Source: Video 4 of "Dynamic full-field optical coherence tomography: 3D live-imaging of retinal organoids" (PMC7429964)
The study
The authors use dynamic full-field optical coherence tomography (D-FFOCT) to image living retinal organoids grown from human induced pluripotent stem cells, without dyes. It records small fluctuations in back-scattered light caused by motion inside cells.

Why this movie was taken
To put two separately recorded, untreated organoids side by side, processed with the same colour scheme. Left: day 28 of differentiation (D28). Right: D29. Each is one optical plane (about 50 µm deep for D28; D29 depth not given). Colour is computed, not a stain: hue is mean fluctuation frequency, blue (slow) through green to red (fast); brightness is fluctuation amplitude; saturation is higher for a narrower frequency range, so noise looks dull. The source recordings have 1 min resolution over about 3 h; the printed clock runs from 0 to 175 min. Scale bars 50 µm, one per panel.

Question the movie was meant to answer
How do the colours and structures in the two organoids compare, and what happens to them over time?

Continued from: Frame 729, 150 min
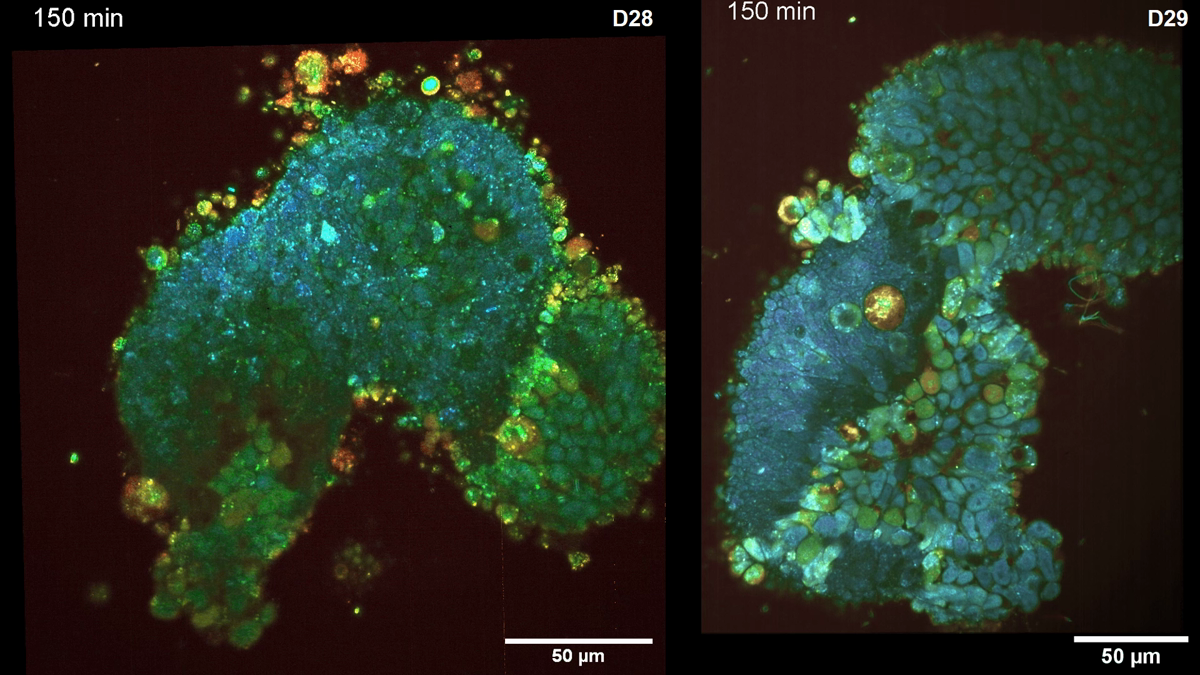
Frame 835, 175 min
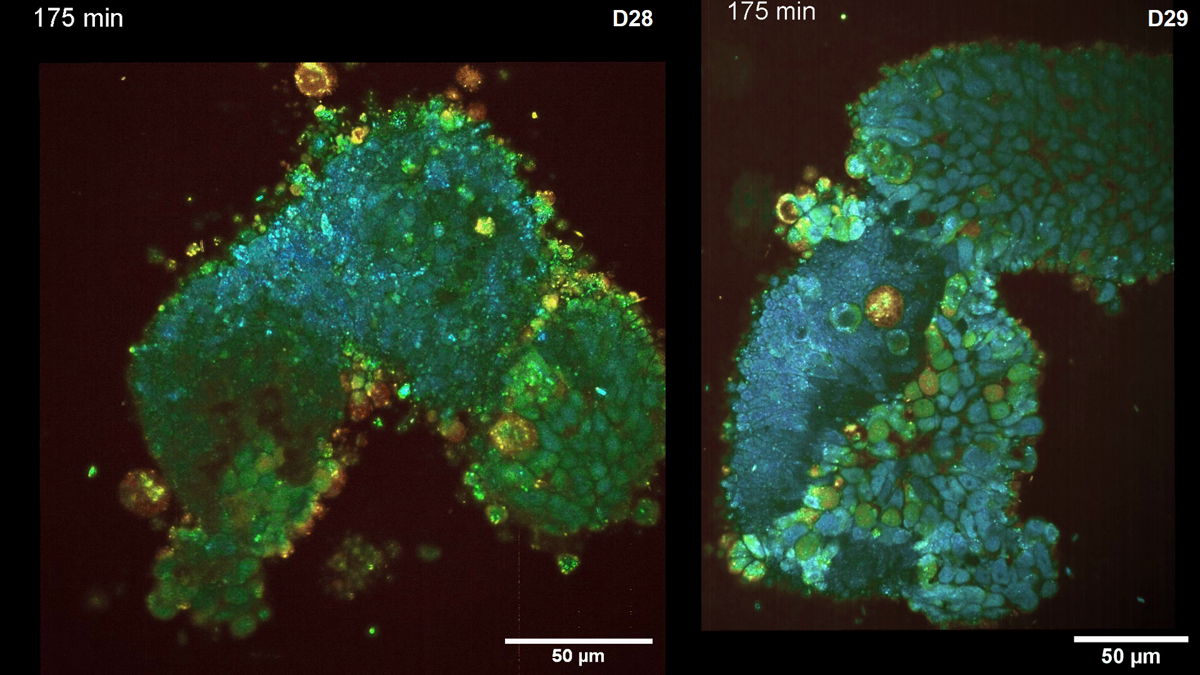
A suspected dying cell in the D28 sheet collapses in place. Its smooth, fast body, still edged by a bright remnant at 150 min, gains coarse granules from about 162 min and is a compact, strongly fluctuating knot by 175 min. The surrounding packing largely holds, so local breakdown is likelier here than drift; the authors also label this region "Death of cells" in their companion recording, though no death marker was used.

The top body with a slow core is gone by 162 min, most likely detached or out of plane. Round, fast bodies crowd the cleft apex and the inner edge of the left lobe, and the upper margin turns ragged and grainy, suggesting continued shedding. The imaged cross-section has now shrunk by roughly 30% since the start, so D28 has lost or moved much tissue from this plane.

D29's filaments vanish by 154 min, supporting loose material. A third round cell, about 10 µm wide and only a faint outline at 150 min, becomes distinct near the two large ones by about 165 min, either rounding up or entering the plane. Neither large cell ever divided or fragmented. Retinal progenitors filmed this way elsewhere passed from prometaphase to telophase in 16 min (PMC10539404), so three hours of roundness argues against ordinary mitosis. D29 thus keeps its regions while loosening its rosette, whereas only the upper part of D28 keeps its starting layout.

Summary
Both organoids are living neural tissue whose organelles and cytoplasm keep moving; that internal motion supplies the contrast. D28 starts as a compact, slow-moving sheet with scattered fast cells and a cavity of probable dying cells. Smooth, swollen bodies there turn grainy and strongly fluctuating (33 to 40 min, about 62 min), and a cell in the upper sheet does the same from 162 to 175 min, in a region the authors label as cell death in their companion recording. In other D28 organoids imaged this way about 3 to 4% of cells were TUNEL-positive (PMC10539404), so scattered death is expected. The cavity's last large body vanishes between 110 and 113 min while its surroundings hold, and a cleft opens beside the former cavity, mostly at 125 to 140 min. A depth stack of this organoid shows the cavity spanning tens of micrometres and no such cleft in its upper 70 µm or so, so simple depth drift is unlikely; local collapse, separation of the lobes or tilt could explain both. One lower lobe fills with packed, slow ovals, probably a deeper layer entering the plane. Fast bodies accumulate at the surface, probably shed cells and debris, and the imaged cross-section shrinks by roughly 30%.

D29 keeps a fine-textured, slow territory, an oval-cell territory and a connected lobe. Its surface cluster grows, two large round cells persist undivided, and its radial order loosens gradually, most clearly from about 125 min, whether from cell rearrangement or a changed plane.

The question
The movie answers this partly. At 0 min both organoids mix slow tissue with fast, rounded cells, in the same range of motion states. D28 shows more fast, grainy debris and an inner cavity; D29 shows clearer regions, larger oval profiles and a probable rosette. Packed ovals and elongated, radially arranged profiles also occur deeper in the D28 depth stack, so plane choice alone could produce much of that contrast. Over time D28 changes more: its cavity contents break down by 75 min, the cavity is absent by 113 min, and two lower lobes are separated by a deep cleft at 175 min. Its upper sheet stays mostly slow but loses about a third of its signal; its lower half does not keep its starting pattern. D29 keeps its regions, and its fine-textured territory holds its motion state. With one organoid per age and single planes, the movie cannot attribute these differences to age.

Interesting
1. The two large D29 neighbours diverge. The grainy one becomes faster, mostly by 50 min, while the other dims after about 100 min, slows slightly and shows a quiet centre. They may be in different states, perhaps stressed and resting; ordinary mitosis is unlikely, since it takes tens of minutes at most in such tissue (16 min from prometaphase to telophase, PMC10539404). I am moderately sure of the divergence, but not of its cause. Volumetric imaging, then staining the same cells for cell type, mitosis and caspase-3, could test this.

2. Smooth, fairly fast, rounded cells line the boundary between D29's fine-textured and oval-cell territories, more clearly at 75 to 175 min than at 0 min; at least one turned from grainy to smooth by about 95 min. They could be differentiating or stressed cells at a tissue border, and those that stay round for over an hour are probably not in normal mitosis. I am fairly sure of the pattern, less of its cause. Phospho-histone H3, progenitor, neuronal and death markers could separate these.

3. Swollen, smooth D28 bodies repeatedly become grainy and strongly fluctuating, but the sequence is not fixed: the large cavity body stays smooth until it suddenly vanishes, and two grainy bodies at the lower lobes round up and swell again by 150 min. This may reflect different routes of cell death; I am moderately confident that these cells are dying. Annexin V, propidium iodide and a caspase reporter, imaged alongside in 3D, would test the order.

